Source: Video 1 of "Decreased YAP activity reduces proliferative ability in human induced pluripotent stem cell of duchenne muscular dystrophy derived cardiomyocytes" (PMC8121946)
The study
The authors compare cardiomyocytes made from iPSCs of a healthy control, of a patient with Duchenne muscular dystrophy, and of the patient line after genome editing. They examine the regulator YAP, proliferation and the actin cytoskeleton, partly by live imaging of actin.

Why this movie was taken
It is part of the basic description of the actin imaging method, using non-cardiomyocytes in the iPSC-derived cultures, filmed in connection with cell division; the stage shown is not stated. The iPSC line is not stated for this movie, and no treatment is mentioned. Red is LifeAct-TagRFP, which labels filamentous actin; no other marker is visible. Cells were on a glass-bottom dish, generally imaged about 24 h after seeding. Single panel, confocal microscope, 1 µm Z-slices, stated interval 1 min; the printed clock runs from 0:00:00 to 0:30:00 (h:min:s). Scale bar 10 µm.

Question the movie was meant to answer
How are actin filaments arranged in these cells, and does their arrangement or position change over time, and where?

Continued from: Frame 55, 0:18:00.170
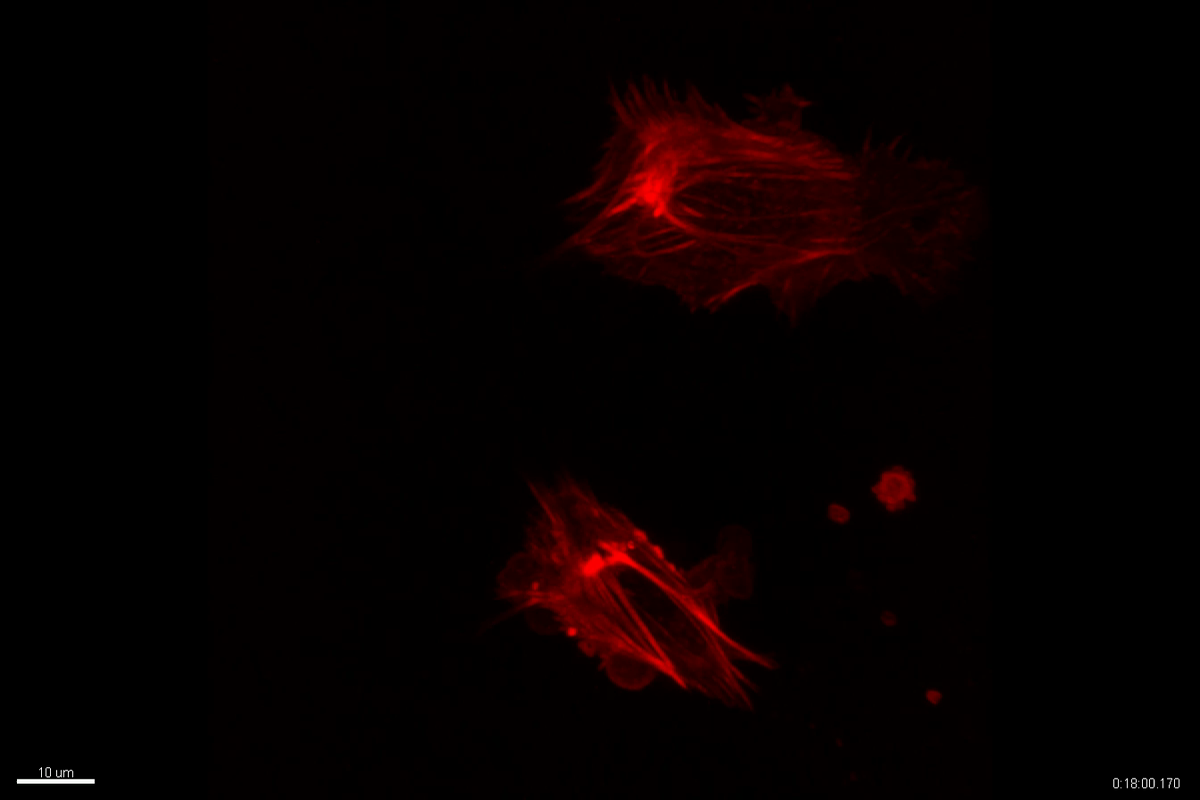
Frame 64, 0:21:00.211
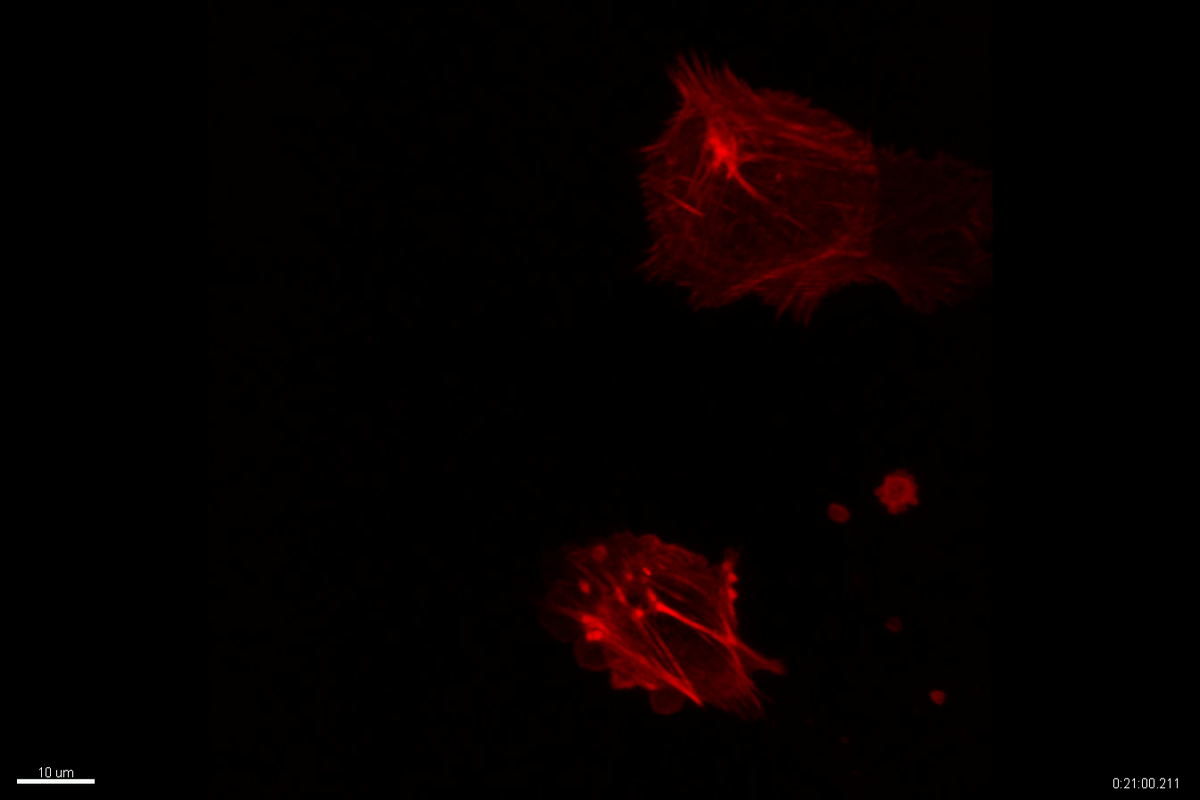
The recoil is winding down, and both cells settle into shorter shapes while reorganising their actin. The upper cell's rear pulls in 7–8 µm by 19 min and about 3 µm more by 20 min, then stops. Its point becomes a broad edge with short, fine spikes, suggesting that load is now spread over many small adhesions. Its body stress fibres fade somewhat beyond bleaching as tension presumably falls, with short fragments rearranging near the rear. The front reaches the edge of the imaged area by 19 min, so its advance can no longer be measured. The sharp step behind it, now flanked by notches, leaves an overlapping dim neighbour possible instead of a lamella.

The lower cell becomes compact: its spikes toward the lost contact withdraw and its knot breaks into several foci, while the far fibre tips slip about 2 µm further outward, ever more slowly. One large bleb swells by 19 min and is gone by 20 min. The bulge beside the cable contracts into bright dots by 21 min, probably cortex reassembled and pulled in. Persisting cables make this contraction with blebbing, not clear mitotic rounding.

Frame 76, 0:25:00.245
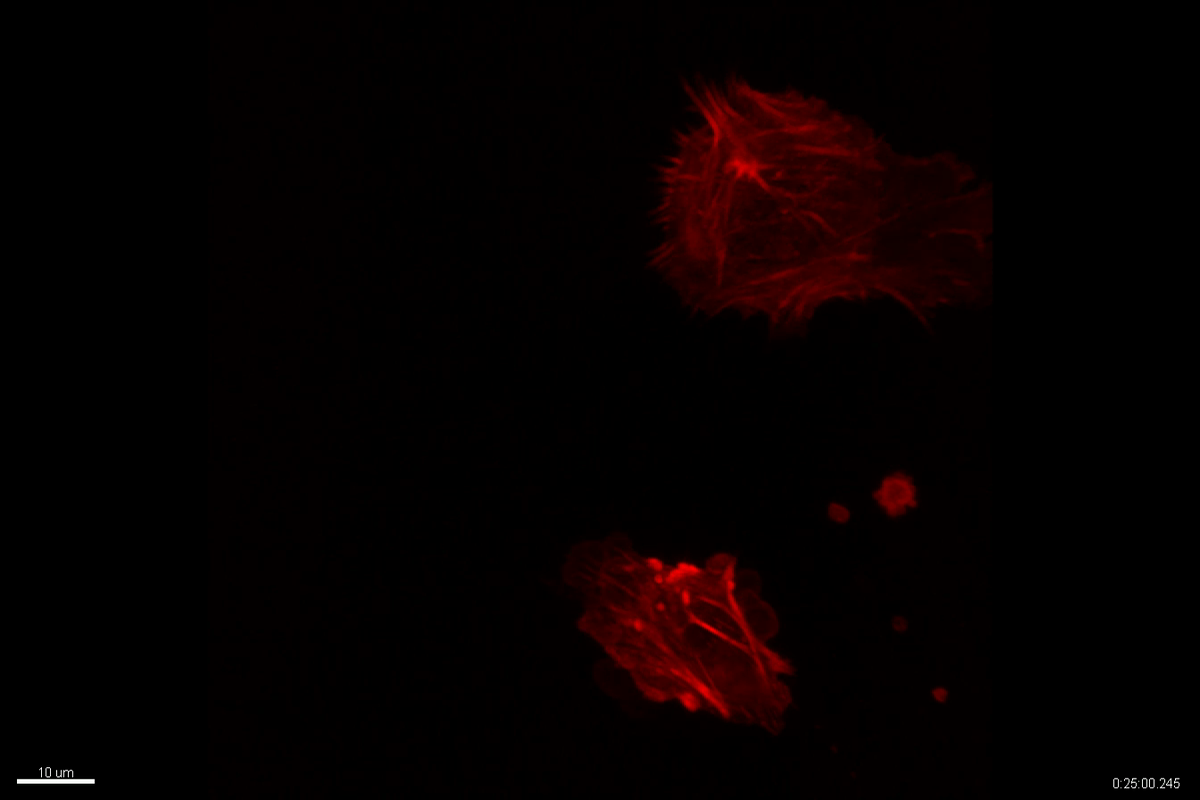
The lower cell keeps its bundles under load while its cortex repeatedly fails and repairs. Large, actin-poor blebs crowd the margin facing the lost contact at 22 min, shrink by 23 min to bright actin rims and foci, and return at 24 min; beside the crossing bundles a bulge swells at 23 min and again at 25 min, next to a bright cortical cap. The two sites look roughly alternate, but large blebs also swell along the margin opposite the bundles throughout, so simple shuttling of cytoplasm between two places does not explain the pattern. High cortical tension or weak membrane attachment over much of the cell fits better, and one-minute sampling may miss whole cycles. The crossing bundles survive, although the far fibre tips creep about 3 µm further outward, so the whole cell edges away from its former partner.

The upper cell's rear creeps forward only another 1–2 µm, and its knot becomes less dominant as fibres spread along the rear and lower margin. Some fibres now run across the former step into the front, favouring a maturing lamella over an overlapping neighbour, probably as new adhesions anchor them. Overall fibre contrast in the body stays level once bleaching is allowed for, so fibres are being redistributed rather than gained.

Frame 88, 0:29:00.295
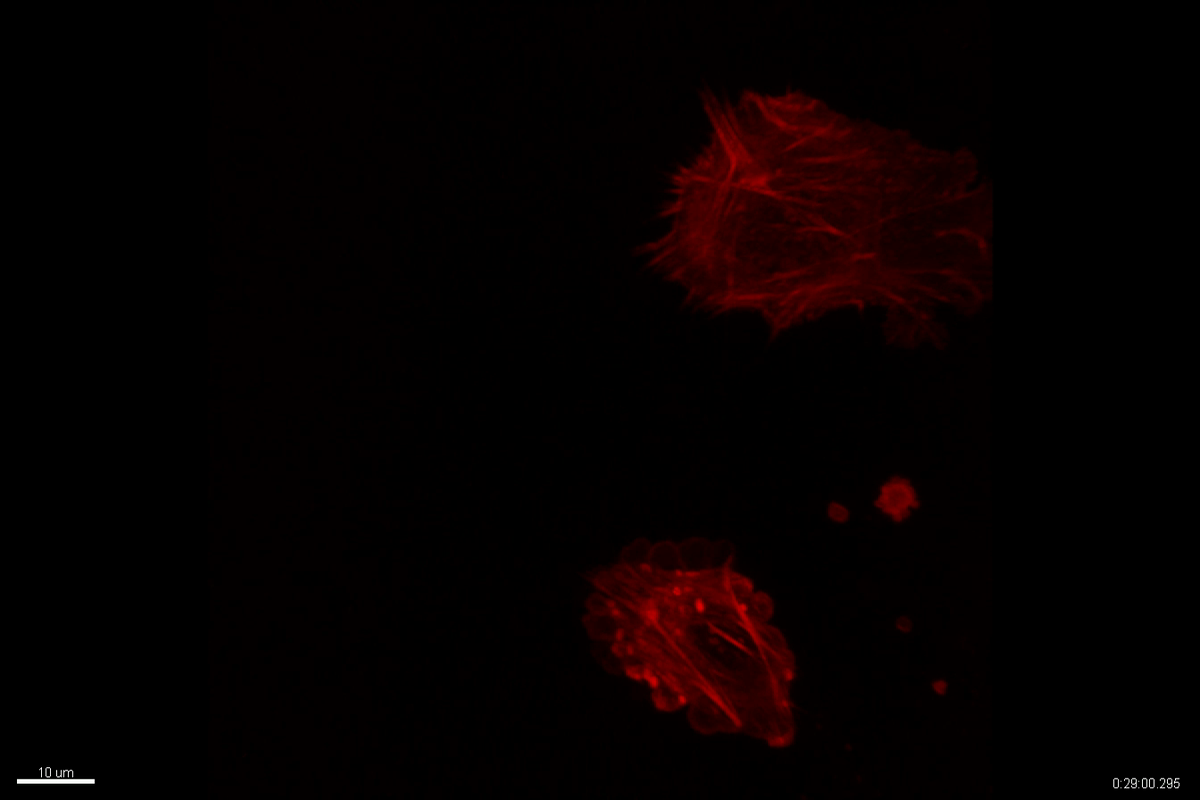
The lower cell's blebbing continues around almost its whole edge and now includes the far end. The bright cap disperses by 26 min into a row of small rimmed blebs as the bulge beside the bundles pulls in, and by 27 min, and again at 29 min, several margins bleb together. At the far end a rounded bleb swells past the fibre tips, reaching about 3 µm beyond the earlier edge at 28 min, and by 29 min it has drawn back behind a bright actin rim. Even the end that still looked anchored therefore loses its membrane attachment for a minute or two, as expected if tension is high or attachment weak throughout the cell. One crossing bundle thins and shortens to an isolated segment beside the actin-poor oval, probably by losing its end attachments or disassembling, while long bundles along both flanks persist.

The upper cell's knot keeps dispersing as lengthwise fibres span body and front, supporting a maturing lamella. Its rear no longer advances and spreads back by 1–2 µm, with small spikes, so retraction there has ended. A small dim protrusion appears along the lower front margin at 29 min. Neither cell shows a contractile ring.

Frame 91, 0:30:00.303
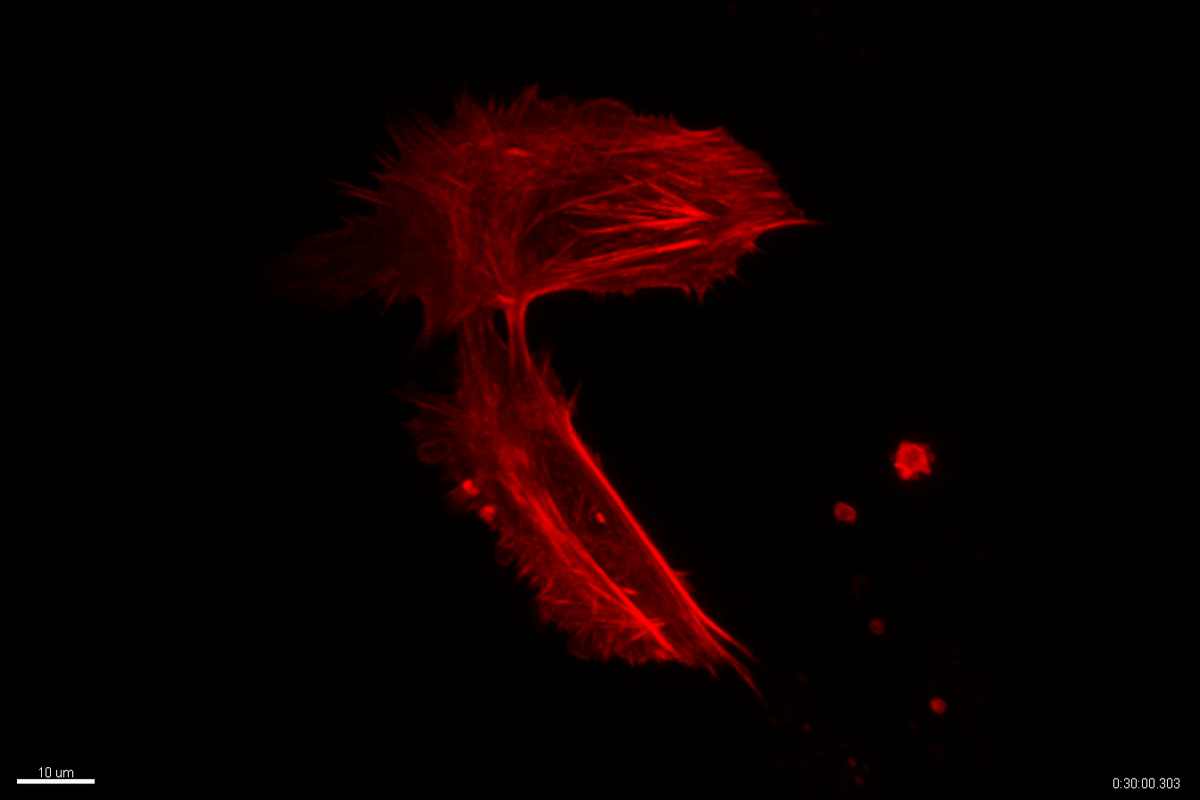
The cells did not do what the clock implies. Within one minute, two separated bodies would have to travel tens of micrometres, respread, rebuild long cables and rejoin through a stranded neck, far faster than any protrusion seen here. Instead the joined pair matches the 0 min image in every detail: stress fibres converge on the upper cell's pointed end, a straight cable runs along the lower cell's free edge, and its tapered tail is back. The isolated fragments have also returned to their starting places, and LifeAct-TagRFP is as bright as before bleaching, in cells and fragments alike. This is the first image shown again under a late time stamp, as also happens at the end of other movies from this paper, and cannot be read as recovery or refusion.

The last reliable state is therefore 29 minutes: the upper cell spread, the lower compact and blebbing. Actin rearranged most at margins and the parting contact, while many bundles persisted but shifted, bent or remodelled. Cell division was not shown.

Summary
These non-cardiomyocytes hold their shape by balancing contractile actin bundles against adhesion to the dish and to each other, and LifeAct-TagRFP reports the filaments. At 0 min two spread bodies share a stranded, actin-rich neck. By 4–8 min the lower cell blebs along its margins, both bodies draw in, and the outermost neck strand comes free. At 9–10 min the upper cell's long tail collapses, probably as adhesions fail under myosin pull, and from the same minute its opposite end advances as a fibre-poor front, at nearly 3 µm per minute from 12 to 16 min. The remaining two strands part between 16 and 17 min. Both cells recoil and gather actin into bright knots, and even the lower cell's far fibre tips slip 2 µm outward, showing that the contact carried tension. The upper cell's rear releases by 18 min. It then settles into a broad shape, and fibres later extend into its front. The lower cell compacts, edges away from its former partner and blebs around nearly its whole edge, yet keeps long bundles. Neither cell shows mitotic rounding or a contractile ring.

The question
The movie answers this partly. At 0 min, filaments form converging stress fibres in the upper cell, a thick edge cable and lengthwise bundle in the lower cell, spikes at margins and strands in the neck. Position clearly changes: the tail at 9–10 min, the neck from 7 to 17 min, the front from 10 min until it leaves the imaged area at 19 min, both recoiling ends at 17–18 min, and the lower cell's far fibre tips, which move about 8 µm outward from 16 to 25 min. Many inner bundles outlast these changes, but bend, shift or thin (17, 21, 29 min). One-minute sampling, steady bleaching and possible small focus shifts prevent following single filaments. The 30 min image is the 0 min image repeated. A link to division remains unproven, since no stage marker or midbody is visible.

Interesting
First, the upper cell's rear releases within about a minute of losing the contact, and the lower cell's far end slips outward in the very minute of parting. The contact may have shared load with adhesions across both cells. Confidence is moderate, from one event, and the rear could have been failing already. Laser-cutting strands while imaging paxillin and traction forces, with and without myosin inhibition, would test this.

Second, the lower cell blebs extensively while keeping thick bundles. High contractility, weak membrane-cortex attachment, light stress or early death could explain it. The observation is secure, its cause is not. Lower light doses, ROCK inhibition, ezrin imaging and a caspase reporter would separate these.

Third, the bodies may be daughters pulled apart by opposing traction rather than neighbours in contact. Confidence is low. Earlier filming from mitosis, with tubulin, midbody, junction and nuclear markers, would decide, and photoactivating a cytoplasmic dye in one body would show whether they share cytoplasm.

